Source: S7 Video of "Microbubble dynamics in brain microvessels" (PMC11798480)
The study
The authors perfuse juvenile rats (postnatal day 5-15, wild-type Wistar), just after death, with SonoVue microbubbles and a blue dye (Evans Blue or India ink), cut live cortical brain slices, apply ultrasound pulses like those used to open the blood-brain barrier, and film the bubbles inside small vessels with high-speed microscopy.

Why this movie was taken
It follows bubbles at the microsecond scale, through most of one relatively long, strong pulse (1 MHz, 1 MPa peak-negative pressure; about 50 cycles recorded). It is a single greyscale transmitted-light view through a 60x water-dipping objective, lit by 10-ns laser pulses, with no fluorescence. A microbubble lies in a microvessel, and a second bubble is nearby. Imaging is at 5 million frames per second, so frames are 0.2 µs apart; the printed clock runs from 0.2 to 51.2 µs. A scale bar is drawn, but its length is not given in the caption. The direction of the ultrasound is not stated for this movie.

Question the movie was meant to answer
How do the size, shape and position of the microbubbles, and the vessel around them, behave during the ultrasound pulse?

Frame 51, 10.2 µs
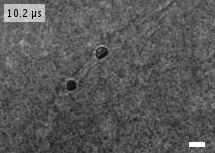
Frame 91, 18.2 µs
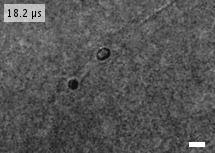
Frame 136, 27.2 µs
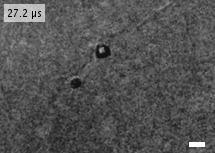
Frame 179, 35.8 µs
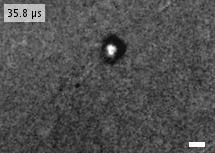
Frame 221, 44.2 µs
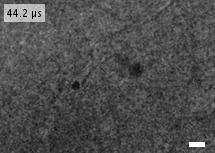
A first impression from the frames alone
A shape oscillation at half the driving frequency precedes the escape. Seen: from about 22 µs the partner's expanded form alternates between a bright and a dark centre on successive cycles, and its smallest outline alternates between elongated along and across the vessel. The companion shows no clear alternation. Established: parametric surface modes at half the drive frequency occur on strongly driven bubbles. Inference: the instability grew as the partner enlarged and may have produced directed jets or tangential loads that weakened the wall before the escape.

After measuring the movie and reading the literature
Bubble rocks every second cycle before escaping vessel
In about seven ultrasound cycles before one microbubble broke sideways out of a rat brain capillary, its look and its sideways position flipped back and forth every second cycle; one bubble in another movie showed a similar flip in shape yet stayed in its vessel, so the flip alone does not mean escape.

What cannot be shown comes first: whether the half-frequency motion helped the bubble break out. There is one escaping bubble, jets are not resolved at 5 Mfps, and one of the five other bubbles tested alternates without escaping.

The observation itself is right. A microbubble driven at 1 MHz normally repeats its motion every cycle. With exactly five frames per cycle, same-phase images compare directly. In frames 111-150 (22-30 µs) the partner's core brightness has a half-frequency component of 0.346, against about 0.01 earlier and at most 0.013 in the companion and two tissue patches. It holds when the core is followed with the bubble (p 0.003 or less at three phases). With position removed, about half of the cycle-to-cycle image variance is strict alternation, against 14% by chance. The bubble also swings across the vessel on alternate cycles when small (p 0.02-0.03), but not significantly when large. Its maximum radius does not alternate. Onset is gradual, from about cycles 16-22. Elongation at minimum size alternates, though those outlines are only about 4 pixels in radius.

Five frames per cycle means an odd/even camera mismatch could mimic this. It does not: odd and even frames within a cycle share the same state, and the companion in the same frames is steady. The published drive pulse is flat.

The best reading, which is inferred, is a non-spherical, partly side-to-side instability at half the drive frequency. It grows as mean radius rises from 3.9 to 5.5 µm, where rough estimates put low-order modes near 0.5 MHz; the companion stays at 3.3 µm. Refocusing along the optical axis may contribute to the bright/dark change.

Two of six bubbles tested in four movies alternate. The second, in S1, stays in its vessel. Its elongation flips on ten successive cycles (p 0.003), with 32-43% of image variance in alternation at five phases, yet its position and core brightness do not alternate. So it resembles an oblate/prolate mode, and the alternation is not sufficient for exit. S2 shows none and S3 nothing consistent.

The source paper plots this bubble's radius (Fig 5D) and dates asymmetry to about 35 µs, at exit; it mentions periodic hourglass shapes without a frequency. Half-harmonic modes at 1 MHz, including alternating rigid-body motion, elongation and cyclic jets, are known for coated microbubbles on gels and cells (PMC11999868). What is left as new is the setting: brain microvessels, once shortly before extravasation. The next test is to score shape and swing separately in many bubbles that do and do not escape.

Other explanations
1. Odd/even-frame camera artefact (same-phase frames alternate in parity): rejected. Neighbouring odd and even frames of one cycle share the bright or dark state, the parity-signed deviation changes sign with phase, companion and background are steady, and S1 has 10 frames per cycle. Under 2%.
2. Sampling beat or an alternating drive: rejected. Radial frequency is 1.00 MHz, the published 30-cycle pulse has a flat envelope (S2 Fig; a 0.2 MPa calibration pulse, not this exposure), and the companion does not alternate. Under 2%.
3. Movement in and out of focus at f/2 with little shape change: not excluded, about 20% as the main part. It would still be half-frequency motion, and would not explain the S1 shape change, where position and core brightness do not alternate.
4. Period-doubled breathing: maximum radius does not alternate (p 0.75); about 3% alone.
5. Alternating collapse/jet and rebound from the wall: not separable at 5 Mfps; may be the same mode at large amplitude.
6. Driven by the companion: it has no f/2 response. About 3%.

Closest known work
Nearest, PMC11999868 (Cattaneo 2025, Nat Phys; passages opened). Lipid-coated microbubbles at 1 MHz on gel or cells develop half-harmonic (Faraday) shape modes above a threshold: l=1 alternating rigid-body motion, l=2 oblate/prolate, up to l=6, degree rising with size; l=1 and 2 on cells; cyclic jets puncture membranes. Same: drive frequency, two-cycle flip, to-and-fro motion or elongation. Different: flat substrate, side view, no vessel, no escape. Left as new: the flip in 2 bubbles inside real brain microvessels, once shortly before escape.
PMC10945333 (chick CAM; passages found by search terms): extravasation at 1 MHz, and acoustic half-order peaks rising with pressure; no shape mode in the passages read.
PMC11798480 (source; opened): extravasation and asymmetric oscillation, no half-frequency analysis.
Abstracts only: PMC6863384 (jetting in a capillary at 200 kHz), PMC13028647 (surface modes on air bubbles).

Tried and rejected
- Half-frequency breathing: maximum radius does not alternate. Alternation of thresholded radius at frames 60-105 (phase 3, 9 of 9) comes partly from open-ring segmentation failures (frames 68, 98); image tests there are not significant. Elongation at minimum size also had one sign in 8 of 9 cycles then, but failed permutation.
- 'Switches on within 2-3 cycles': withdrawn; onset is gradual.
- Alternation in the companion: isolated hits only (p 0.024; 0.029 and 0.031, a check, all before cycle 22); treated as chance.
- S3: phases 2, 4 and 5 at p 0.03-0.06; not counted.
- S1: core, centroid and area do not alternate; phase 3 q failed in the automatic re-run (p 0.86) though it alternates by sign from cycle 7; the whole-patch lag test is weak (44.0 vs 40.1).
- After frame 150 D1 is below D2 (1121 vs 1795): no half-frequency excess shown during exit, when movement dominates.
- Mode predicts exit: not upheld (S1).

